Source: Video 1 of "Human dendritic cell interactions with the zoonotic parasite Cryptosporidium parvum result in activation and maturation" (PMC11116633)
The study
The authors grow primary dendritic cells from blood monocytes of healthy human donors (GM-CSF and IL-4, six days), expose them in vitro to C. parvum oocysts and sporozoites, and test how the cells respond.

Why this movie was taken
It is part of the live imaging of dendritic cell shape and position in the presence of the parasite. Parasites were added either directly or after the cells had been kept overnight with LPS (a bacterial stimulus); the file has no caption, so which of these two conditions is shown is not certain (by the order in the text, probably without LPS). Single panel, 3D holotomographic microscope, 60x. Grey: refractive index, label-free, shows cell bodies. Blue: Hoechst, DNA. The parasites were fluorescein-labelled, but no separate colour for them is described. One image per minute; clock in hours:minutes, 00:00 to 03:22. Scale bar 20 µm.

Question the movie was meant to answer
What do the shape and position of dendritic cells do over the hours after parasites are added?

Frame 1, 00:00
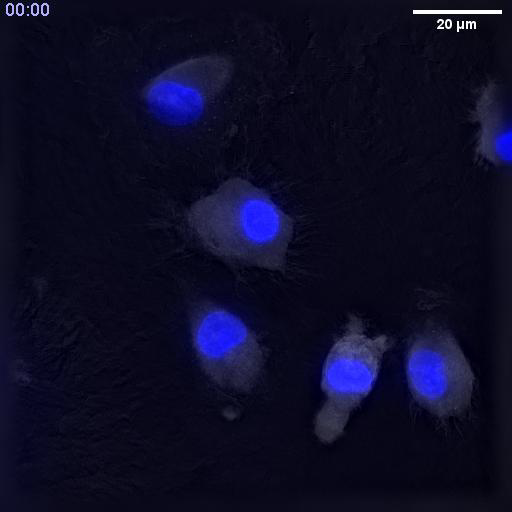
These are human dendritic cells, sentinels that sample their surroundings by engulfing particles and fluid, sense microbes through receptors such as Toll-like receptors and lectins, and then mature to carry antigen to T cells. Their actin cortex drives both jobs, building the ruffles and fine protrusions that probe, capture and crawl. *C. parvum* normally invades gut epithelium, where dendritic cells can meet its roughly 5 µm oocysts and the slender, motile sporozoites they release. The experiment asks whether that encounter changes how the cells spread, extend and move.

At the start, the six cells (one only partly in view) are adherent and separate, each with one intact, mostly off-centre nucleus, and Hoechst shows no fragmented chromatin that would suggest apoptosis. They differ in shape: the central cell is spread about 23 µm wide and bristles with hair-like processes, either probing filopodia or retraction fibres. A lower cell is narrower and optically denser, with irregular protrusions at one end and a blunt lobe at the other, so it is probably polarised, though one frame cannot show movement. A body about 4 µm across beside another cell is oocyst-sized but could be debris; no parasite can be identified with confidence.

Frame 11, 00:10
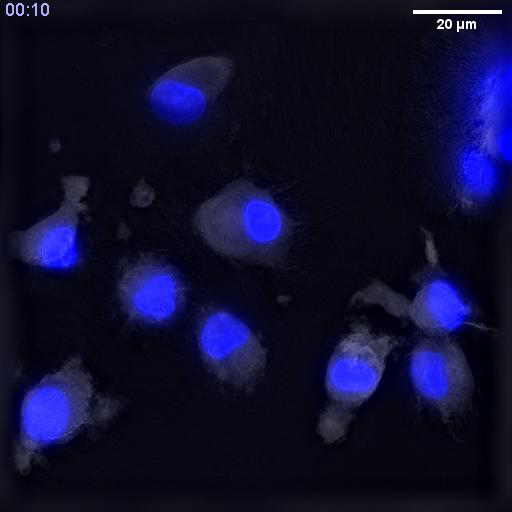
The population is growing by settling rather than division. Dendritic cells are weakly adherent, and at least five more come down among the six residents, probably from suspension and perhaps stirred up when parasites were added. Early arrivals look blurred and shift tens of micrometres in a minute, too fast for crawling, so fluid is carrying them; others hold their place from about 00:05, as expected once integrins grip the surface.

Newcomers remodel quickly. The cell settling beside the lower-right resident goes from several short processes to a broad, veil-like extension over 10 µm long plus thin spikes, probably from branched and bundled actin respectively. It ends up against that resident, though it may partly lie above it. The residents barely move; the central cell rounds slightly and shows fewer fine processes.

The oocyst-sized body noted earlier has left its neighbour, so it was not firmly bound. No parasite capture is evident, and spreading after landing could explain these shape changes without one.

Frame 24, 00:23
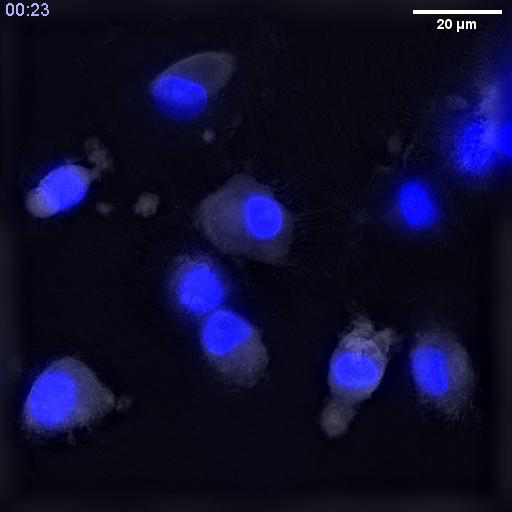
The newcomers are now exploring, while the cells already spread at the start stay anchored. The left-hand cell makes the first clear contact with a possible target. From 00:15 it sends thin threads toward a rough, oocyst-sized body, and at 00:20 a thicker process arches out until its tip touches it. By 00:21 the process has shortened and the body stays where it was, so the cell probed it without pulling it in. Bundled actin probably drives such sampling; the body could be an oocyst or debris. Meanwhile the cell's nucleus advances about 13 µm toward its upper protrusion, mostly early, and the trailing part shortens into a compact, denser oval, consistent with actomyosin contraction.

The lower-right newcomer remakes its veils and spikes every few minutes and travels about 23 µm from its neighbour. Roughly half comes after 00:21, when its body fades around a still-visible nucleus, so it has probably let go and lifted rather than crawled. Its contact with the resident lasted only minutes, so the grip I inferred earlier was weak.

The rounded cell meets a stationary neighbour, perhaps rolling or overlying it, and the lower-left cell withdraws its projections. The lobed resident has not travelled, weakening my reading of it as migratory.

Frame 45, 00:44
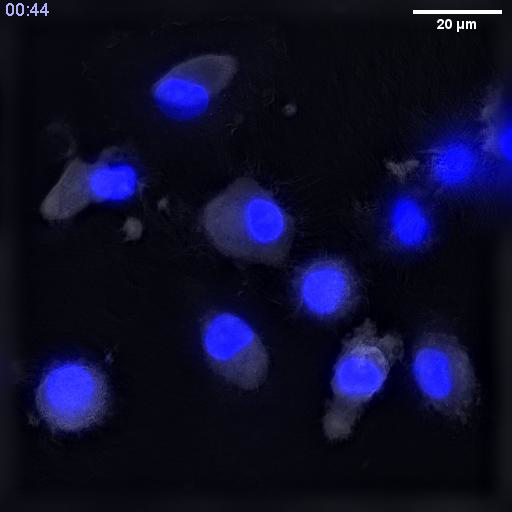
The dendritic cells are separating by how firmly they hold the surface: the residents barely move, while the loosely attached cells keep searching. The left-hand cell extends spikes by 00:30 and retracts to an oval. At 00:41 a thin process reaches the smaller of two bodies beside it. After 00:40 its nucleus advances about 9 µm while its tail stays put, stretching the cell to about 21 µm, and at 00:43 its front abuts the larger, oocyst-sized body. By 00:44 that body is a few micrometres clear, so the contact did not become capture. This looks like active crawling with the rear not yet released; the body may have attracted the cell or merely lain in its path.

A Hoechst-bearing sliver about 3–4 µm long reaches the lower-left cell's rim at 00:43–00:44, perhaps a sporozoite or a DNA-containing fragment. That cell has lost its tail and rounded up with its nucleus intact, suggesting weakened adhesion rather than apoptosis.

The rounded cell covers about 24 µm by 00:30, then mostly stalls; without a clear leading edge, rolling or drift is as likely as crawling. The newcomer I thought had lifted regains a dense body with veils at 00:30, then fades again by 00:37, so its grip is probably intermittent.

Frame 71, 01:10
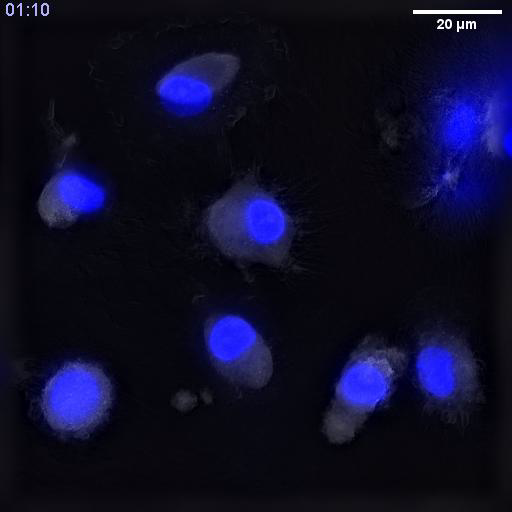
The loosely held cells are now being lost or regrouping, while the residents stay anchored and probe in place. The round cell beside the central resident slides away from 00:52, covers over 30 µm in four minutes, and leaves the field between the upper-right group and the lower-right resident at 00:56. The Hoechst-bearing sliver travels in much the same direction, about 78 µm between 00:45 and 00:56, at roughly 7–8 µm/min. A shared heading suggests that moving fluid carried both, rather than crawling by the cell or gliding by a parasite. In the upper-right group, one cell fades to a Hoechst haze while its branching protrusions stay sharp, so its body has probably left the focal plane.

The left-hand cell's advance fails: by 00:48 its nucleus has swung back about 6 µm toward the anchored rear, and it ends compact. This corrects my crawling reading; it probably extends and recoils because its front grips too weakly.

The central cell's fringe is prominent again, and thin ruffles now ring the top resident, perhaps the edge of a lamella too flat to see otherwise.

The pair of small bodies it had touched, one oocyst-sized, travels about 40 µm past other cells without visible capture. That fits passive drift, since oocysts cannot crawl.

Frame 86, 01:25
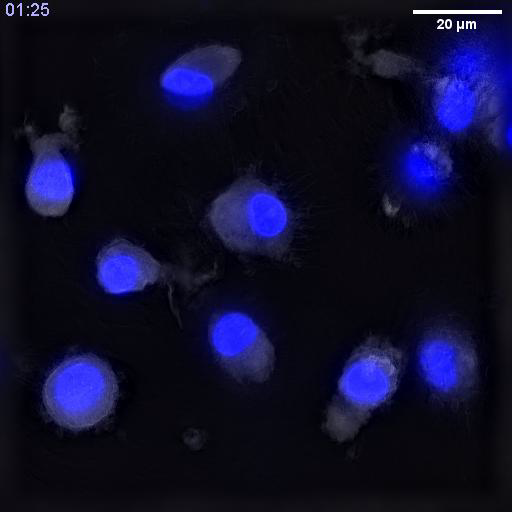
The dendritic cells now show their clearest crawling so far. A newcomer enters from the side between the left-hand and lower-left cells, and its nucleus travels about 26 µm in ten minutes, in bursts: roughly 15 µm between 01:18 and 01:20, a pause, then 6 µm more. During the pause, a thin veil already reaches about 20 µm ahead, and the cell then moves toward it. This fits amoeboid migration, with actin probably extending the front and myosin driving the body forward, though drift may have helped the fast step.

The left-hand cell again pushes out branched protrusions from 01:18. After 01:22 its nucleus shifts about 7 µm into line with them, but its rear barely advances, so it has repolarised without yet migrating.

In the upper-right group, the hazy cell's nucleus returns to focus, so the cell had not been lost. The lower-left cell is smooth-edged with an intact nucleus, and the top resident's ruffles fade. One oocyst-sized body remains free; no capture is evident.

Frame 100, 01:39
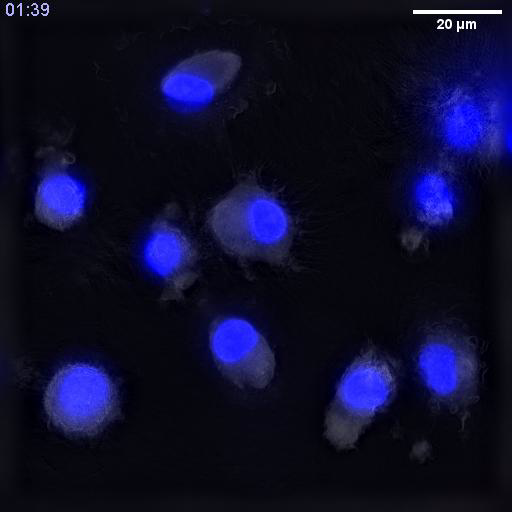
The newcomer cannot sustain its advance, so my crawling reading was too strong: it polarises, but briefly. Its long veil shrinks to a thread by 01:27 and a short fork at 01:30. By 01:32 the body is faint around a hazy nucleus, probably lifted. The nucleus then jumps about 10 µm sideways by 01:34 with a knob ahead, and falls back partway by 01:37 beside a new, opposite protrusion. Competing actin fronts on a weak grip would explain this wandering, though fluid may assist the jump.

The left-hand cell also fails again, its protrusions shrinking as nucleus and rear move away from them. In the upper-right group, the lower nucleus shifts about 7 µm toward a small process, but unsteadily.

Fine ruffles reappear around the top resident, supporting a thin, active lamella around a stationary body. The lower-right resident is also anchored, but curled threads now stand off its edge; they are probably retraction fibres, left attached to the surface as the cell margin draws in.

The oocyst-sized body apparently drifts about 50 µm, slowing as it passes the lobed resident, which does not visibly reach for it.

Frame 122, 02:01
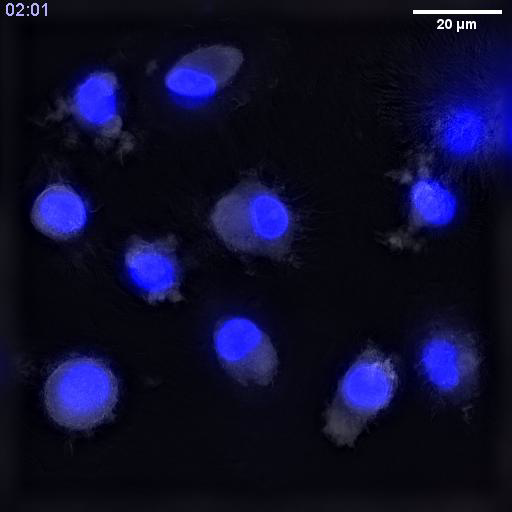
The anchored dendritic cells keep their places while the loosely held ones keep testing the surface, and a new cell joins them. It comes into view between 01:54 and 01:57, beside the top resident, already carrying broad, folded veils. Its nucleus then travels about 11 µm toward the veiled side by 02:01, leaving processes behind. That pace and order fit amoeboid crawling, though drift could contribute.

The earlier newcomer swings back and forth by about 4–8 µm instead of migrating. It turns hazy and loses its veils at 01:50, then has a sharp nucleus and fresh ruffles by 01:54, probably lifting and re-gripping. The lower cell of the upper-right group follows a similar course, refocusing by 02:01 with tufts at opposite ends, perhaps competing fronts.

The left-hand cell puts out thin spikes at 01:46, then rounds up with a smooth rim. The lower-right resident keeps its position while most of the curled threads at its side disappear, as expected if retraction fibres detach or are drawn in. A small body, below oocyst size, slides along this cell's margin between 01:56 and 01:58 and passes on. The oocyst-sized body leaves after 01:43. Neither is visibly captured.

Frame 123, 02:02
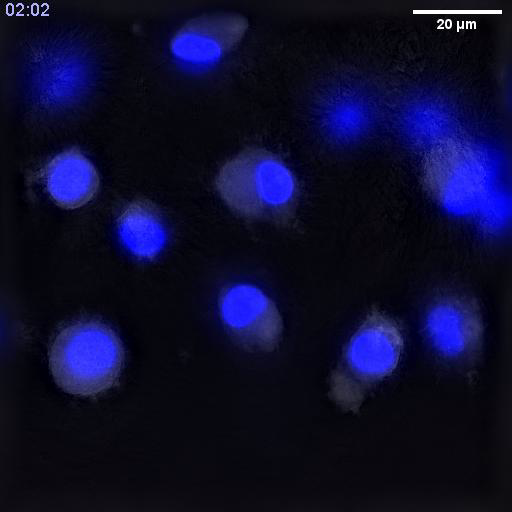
The loosely held dendritic cells are suddenly unsettled, while the anchored ones hold. The residents shift together by about 8 µm with spacing and shape preserved, so the field moved under the microscope and the cells did not migrate. Measured against them, the newest cell's nucleus moves about 10 µm in one minute, blurs and loses its veils, so it has probably let go and lifted. The upper-right group rearranges, and blurred nuclei now lie above and beside it, either its own lifted cells or new ones in suspension. This resembles the opening minutes, when fluid carried cells, so a disturbance of the medium is likelier than any response to parasite.

The earlier newcomer also loses its tufts and slips about 3 µm, and the left-hand cell barely moves. The rounded lower-left cell keeps pace with the residents, so its grip is firmer than I inferred; losing its projections did not mean losing its hold. The central cell's fringe fades, though a focus change could explain that. No parasite capture is evident.

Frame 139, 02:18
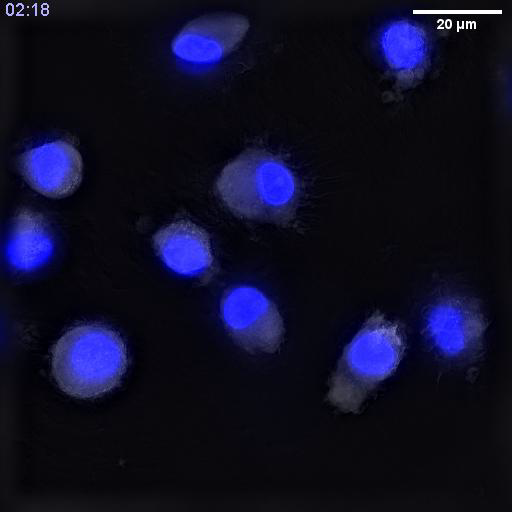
The dendritic cells regain their grip after the disturbance, and two relocate, though only partly by crawling. The newest cell, probably the one that had lifted, is sharp and veiled beside the top resident by 02:05. After 02:07 it passes the resident and covers about 55 µm by 02:18, unevenly: 3–5 µm/min at first, then about 12 µm in the minute after 02:12 and 7–8 µm in each of the next two. Its body turns hazy just before the fastest step, so it probably lifted again and was carried, while the slower stretches suit amoeboid crawling. Its neighbours and a smooth sphere about 4.5 µm across stay put, arguing against strong flow at the surface but not against drift of a lifted cell.

The left-hand cell extends a forked protrusion by 02:07, then its nucleus moves about 6 µm toward it. This time the rear follows by about 4 µm, as expected if the trailing adhesions release.

The earlier newcomer slips about 10 µm, mostly early, leaving the sphere that had lain at its rim just outside it; this may be a membrane bleb or an oocyst, and it is not engulfed. The upper-right group leaves the field by 02:10, while another veiled cell enters from the side. The central cell's fringe returns, so its fading was probably optical.

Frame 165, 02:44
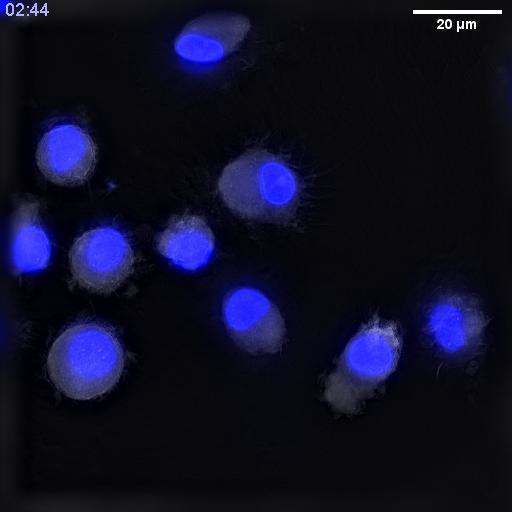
The dendritic cells now gather loosely on one side, but as incoming cells that stall rather than by coordinated migration. The cell entering at 02:18 was blurred; by 02:22 it is sharp, and its nucleus covers about 17 µm by 02:27, then wavers within about 4 µm. At roughly 2 µm/min this suits amoeboid crawling, but the cell stays round with no clear leading front, so drift or rolling before it grips is as likely. A veiled cell follows it in and also stalls, its veils shrinking by 02:44.

The left-hand cell rounds up, and its nucleus shifts about 7 µm, then swings back, so the advance I reported did not last. The fast cell slows to about 1 µm/min and leaves by 02:35, its broad veils mostly behind it, which weakens the crawling reading. The earlier newcomer swaps its processes from one end to the other without travelling, probably a change of polarity.

The residents hold. A Hoechst-tinged speck about 2–3 µm across appears near the left-hand cell at 02:44, perhaps parasite or cell fragment; no capture is evident.

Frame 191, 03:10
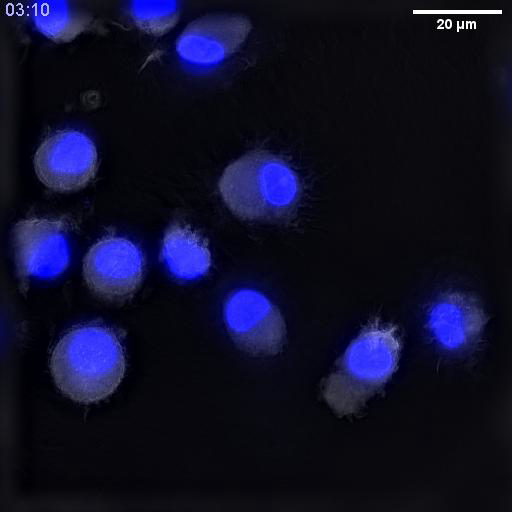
The loosely attached dendritic cells are still arriving and probing without consolidating their gains, while all the anchored residents hold. The veiled cell at the edge stays put until 02:57. Its nucleus then moves about 7 µm by 03:01 and wavers, while a broad ruffled veil remains mostly on the side it is moving away from, either a trailing veil or a new competing front. Its rounded neighbour edges about 6–7 µm toward the earlier newcomer by 03:06, then partly falls back.

The Hoechst-bearing speck stays near these cells: it is visible until 02:51, and it or another is back from 03:03. At 03:04 it is a curved sliver about 4 µm long and 1 µm wide, close to a *C. parvum* sporozoite, which is banana-like and about 5 × 1 µm (PMC9111948). It turns and shifts by a few micrometres within the gap between the left-hand cell and its neighbours, and no cell visibly takes it up. A curved DNA-containing fragment remains possible. The smooth sphere also stays close to the earlier newcomer's rim, unengulfed.

Near the top resident, a cell with large, looped veils moves about 11 µm alongside it by 03:06, at crawling pace, and is leaving by 03:10 as a second follows, so any contact was brief. A ring-like, oocyst-sized body remains where its veils had been, perhaps a parasite or shed membrane.

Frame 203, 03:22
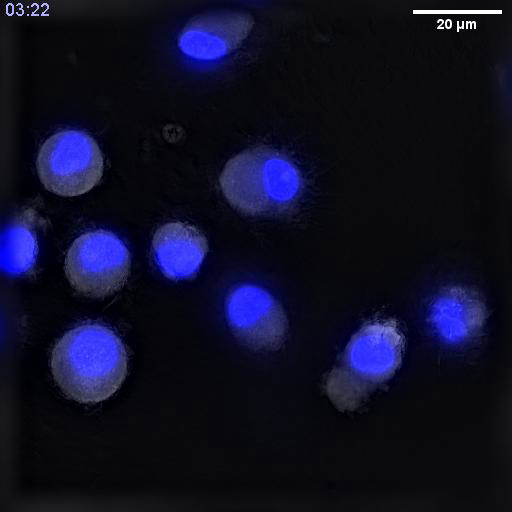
The dendritic cells end the recording as they behaved throughout: residents anchored, the looser cells active but gaining little ground. The veiled cell's nucleus moves back about 7 µm by 03:18, then stalls partly out of view. Its veil stays nearly in place, passing from one side of the body to the other, so the body probably swings around an adhesion. The rounded neighbour retreats about 4 µm. The earlier newcomer draws in its tuft and rounds up, probably as protrusive actin yields to cortical tension; the smooth sphere at its rim is sharp at 03:14 and no longer distinct at 03:22, so its fate is unclear. The veiled cells near the top resident are gone by 03:18.

The ring-like body drifts about 20 µm between cells, mostly by 03:18, uncaptured. Its round rim, inner granules and 5 µm width now favour an oocyst over shed membrane, though without a fluorescein signal this stays unconfirmed. A Hoechst-bearing speck shows again beside the left-hand cell at 03:18, then is lost from view.

Over 3 h 22 min, cells touched small bodies briefly, but I saw no clear capture, division or apoptosis, nor sustained recruitment toward a parasite. Without parasite-free cells, this restlessness cannot be attributed to *C. parvum*.

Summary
Dendritic cells alternate between anchoring to the surface through adhesions and exploring with actin-driven veils and spikes; they travel only when front grip, body contraction and rear release work together. Six cells were adherent at 00:00, and more settled by 00:10, so numbers rose by arrival, not division. The residents stayed put: for the five I could follow, nuclei ended within about 4 µm of their starting places after allowing for field drift. Most also became more compact. The looser cells probed and wandered. The left-hand cell touched an oocyst-sized body with a process at 00:20, stretched against it by 00:43, then recoiled; it was compact at 01:39 and round by 03:22. Some loose cells were carried rather than crawling: one slid out of the field at 00:56, along much the same heading as a drifting particle. A disturbance near 02:02 displaced others, and one then covered about 55 µm by 02:18, partly after apparently lifting. Most loose cells were round and smooth at the end.

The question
The movie answers this partly. Over 3 h 22 min, anchored cells hold position and gradually lose their angular, spread outlines (00:00 against 03:22), while loosely held cells extend, recoil, round up and relocate irregularly (00:44, 01:39, 02:18). The loose group of cells on one side at 03:22 formed as incoming cells stalled, without coordinated migration. Cells touched small bodies for about a minute at a time, but I saw no clear capture, and the ring-like body at 03:22, probably an oocyst, remained free. Small sporozoites or earlier uptake could have been missed. The movie cannot say whether parasites caused any of this: there is no parasite-free control, no separate parasite signal, and the LPS condition is uncertain.

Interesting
1. Residents compact without leaving. The central cell shortens from about 24 to 19 µm, mostly by 01:39, and its outline and those of the top and elongated cells lose roughly a quarter to a third of their area; the lobed cell shortens with little loss of area. This could reflect maturation, contractility or light stress. I am fairly sure of the change and unsure of its cause. Test it with parasite-free and low-light controls, measuring cell volume and footprint and blocking myosin.

2. A curved, Hoechst-bearing sliver about 4 × 1 µm lies among the rounded cells at 03:04, near the size and shape of a sporozoite (PMC9111948). Similar specks appear at 00:40–00:56 and 02:44–02:51. Confidence that it is a parasite is low to moderate. Test with the fluorescein channel, a sporozoite antibody and faster imaging, which would separate gliding from drift.

3. The left-hand cell repeatedly extends, then recoils, twice after touching a small body. Protrusion may outpace adhesion, or the cell may sample and reject. In other dendritic cells, myosin IIA gathering at the front slows migration while aiding antigen uptake (PMC4491822), so the stalls could be sampling phases. I am fairly sure of the cycles, less of the mechanism. Test by imaging actin, myosin and adhesion markers with beads or oocysts, with integrin blocking.

